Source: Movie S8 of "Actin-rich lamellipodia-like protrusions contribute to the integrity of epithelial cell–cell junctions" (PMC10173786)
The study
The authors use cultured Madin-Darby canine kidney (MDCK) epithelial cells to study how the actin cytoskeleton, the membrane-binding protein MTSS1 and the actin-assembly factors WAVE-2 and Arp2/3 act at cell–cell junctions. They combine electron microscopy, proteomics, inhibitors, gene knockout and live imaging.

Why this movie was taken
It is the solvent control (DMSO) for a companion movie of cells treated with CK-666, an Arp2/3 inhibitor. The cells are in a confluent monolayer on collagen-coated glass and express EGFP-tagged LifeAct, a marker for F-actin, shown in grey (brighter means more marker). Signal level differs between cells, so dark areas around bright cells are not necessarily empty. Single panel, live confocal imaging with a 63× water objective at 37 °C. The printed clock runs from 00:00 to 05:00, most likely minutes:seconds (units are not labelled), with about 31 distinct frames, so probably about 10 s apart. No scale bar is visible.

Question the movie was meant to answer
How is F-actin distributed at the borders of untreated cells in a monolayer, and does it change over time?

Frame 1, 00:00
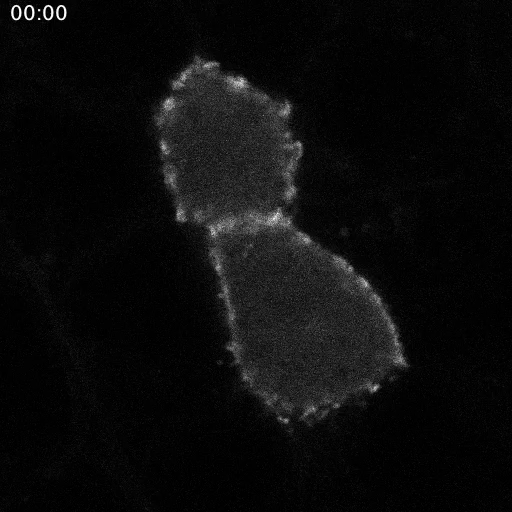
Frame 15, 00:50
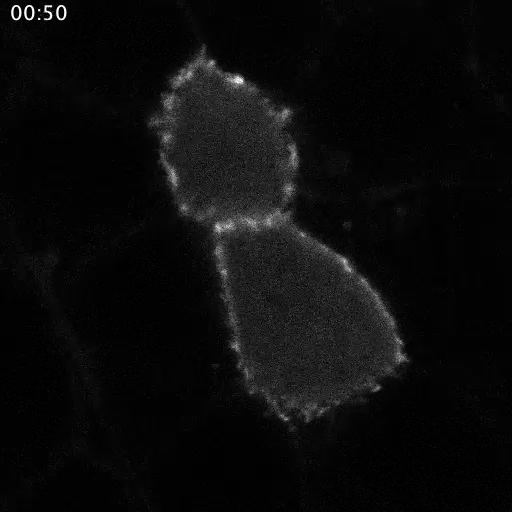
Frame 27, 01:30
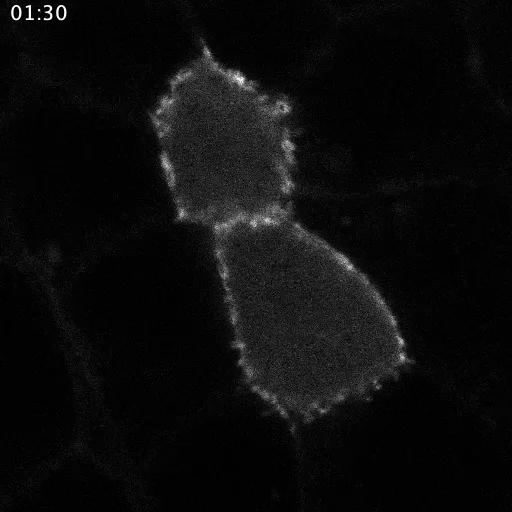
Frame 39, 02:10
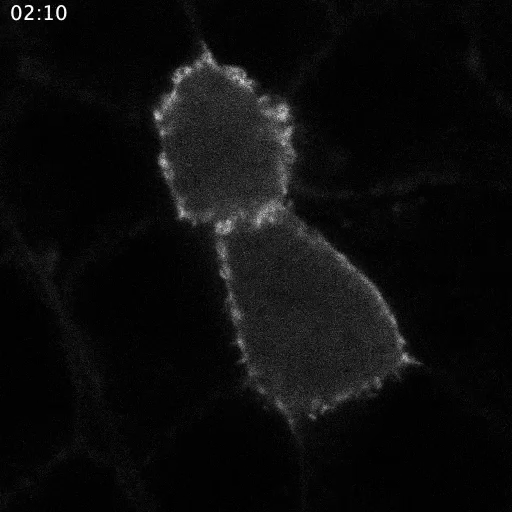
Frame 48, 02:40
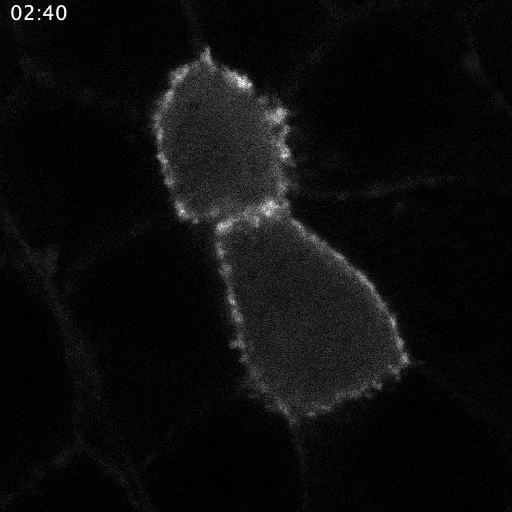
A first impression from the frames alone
A short contact seems to shrink toward a four-cell vertex, possibly the start of a neighbour exchange. Seen: the end of the shared border climbs along the upper cell's flank and the border tilts. The faint border between two dark neighbours that meets the flank just above, once visible, stays at nearly the same level. The stretch between these two meeting points therefore becomes very short by 04:00–05:00; the dark slit there closes by 02:30. Established: shrinkage of a short contact to a four-cell vertex is the first half of neighbour exchange (T1 transition) in epithelia. Inference: the lower cell may be about to gain contact with the neighbour beside the upper cell's flank. The notes describe the slit closing and the tilt but do not connect them to this geometry.

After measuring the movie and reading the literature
A tiny cell contact shortens, but no swap
In one place in one movie, a contact between two kidney epithelial cells appears to shorten within about three and a half minutes from about 1.4 micrometres to roughly half a micrometre or less and then partly lengthens again, but the viewing height may have drifted and no exchange of neighbours is seen.

The deciding tests cannot be run: there is no z-stack, no junction marker and no later imaging. What follows concerns one corner in one movie, with no exchange seen.

Two bright cells, upper and lower, share a border; two dark neighbours lie to the right. The lower dark neighbour touches the upper cell along a short stretch of flank, bounded below by the corner where the shared border ends and above by the faint dark-dark border. If that stretch vanished and the lower bright cell then met the upper dark neighbour, neighbours would have been exchanged.

The approach is there. The shared border's upper edge climbs about 20 px by 200-210 s, while the faint border rises about 7 px and so is not level. The gap falls from about 1.4 um to 0.2-0.55 um, depending on where the faint border is measured, then lengthens to 0.8-0.9 um at 270 s and ends near 0.65 um. The slit closes by about 130-150 s as a finger of the lower cell rises beside it. After that the corner is harder to place, so both the minimum and the re-lengthening are uncertain. Tracking the whole corner gives only 7-8 px, hardly more than the bottom corner's 6.8.

A four-cell point is not shown. The faint border is 1.0-1.4 um wide, wider than the final gap. The plane of view may also change: faint borders brighten several-fold while bright interiors hold steady, and filaments appear late. Gap and brightening both trend with time; once the trend is removed the sign reverses, and most of the climb comes before most of the brightening. So a simple focus shift does not fit well, but slanted or curved borders, or real actin gain in the neighbours, are not excluded.

My best guess, at about even odds, is a micrometre-scale junctional advance that closes a slit; its size is of the order of the protrusions the paper measures. Neither Movie S9 nor the S5-S7 field repeats it, and neither shows the fourth-cell border. Because the uninhibited S5 corner is also nearly still, the quiet CK-666 field says nothing about Arp2/3 here.

The paper plots this shared border in Supporting Fig. S5C along a fixed line that passes this corner, to show laterally immobile clusters, but not the flank contact. Fig. 5B's kymograph is elsewhere. Reversible contact shrinkage, single-vertex sliding and protrusion-led junction elongation are each in print. What remains, a fluctuating short contact, is ordinary.

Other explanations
(1) Height/focus change through slanted borders (about 33%). For: faint borders brighten on several sides and the right one widens, with flat interiors and late filaments; several corners shift 5-7 px. Against: the tip rises 14 px in 0-130 s while the far border gains only 4.8 of about 20 grey levels, and the gap lengthens during the largest gain (9.1 in 210-300 s); the detrended correlation has the wrong sign for a simple shift. A curved or unevenly slanted border could still do this. Real actin gain in the neighbours could also explain the brightening.
(2) First half of a neighbour exchange (about 12%). For: the two meeting points approach to within the width of the faint border. Against: no four-cell point is resolved, the gap lengthens again, and no new contact between lower cell and right-upper neighbour is seen. Test needed: z-stack with a junction marker in all cells for tens of minutes; cannot be run on this file.
(3) Stage drift, spliced frames or display scaling (about 3%). A common shift cannot change a relative gap; corners move in different directions; interiors stay constant. The remaining few per cent is for causes not considered.

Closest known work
Nearest: PMC5703647 (opened in part), fly notum: contacts fluctuate in length, many quartets reach a four-way vertex and go back. Same: a short contact shrinks and re-lengthens without exchange. Differs: E-cadherin marker, apical plane, long imaging, resolved exchanges. What is left as new is only a single, unresolved instance in MDCK.
PMC6037471 (opened in part), fly germband: one vertex slides independently along a cell outline. Same: one end moves more, zipper-like. Differs: in vivo, membrane marker.
PMC6119192 (opened in part), zebrafish endothelium: junction-based lamellipodia, about 6-min oscillations, elongate junctions. Same: actin advance at a junction end. Differs: endothelium, junction markers.
PMC7404176 (opened in part), MDCK tricellular junctions: states that jammed monolayers no longer exchange neighbours, a mild prior against exchange.
PMC10173786 (source, opened in part): junctional protrusions in the same movie; this contact is not described in the passages read.

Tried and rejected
Two-line fit to the cell outline: at threshold 26 unstable (jumps to y=239); threshold 20 falls 224 to 201 in agreement with the tip, threshold 32 falls to 222 then returns to 235; not relied on. Mask areas: the lower cell is constant (about 29,000-29,900 px), the upper cell's mask leaks into the brightening border late, so not used. Whole-region drift gave differing shifts for the two cells; replaced by local tracking. My earlier use of the still CK-666 corners as support for an Arp2/3-type protrusion was dropped, since S5 is also nearly still at the matching corner. A simple focus-drift account by correlation was tested and neither established nor excluded.

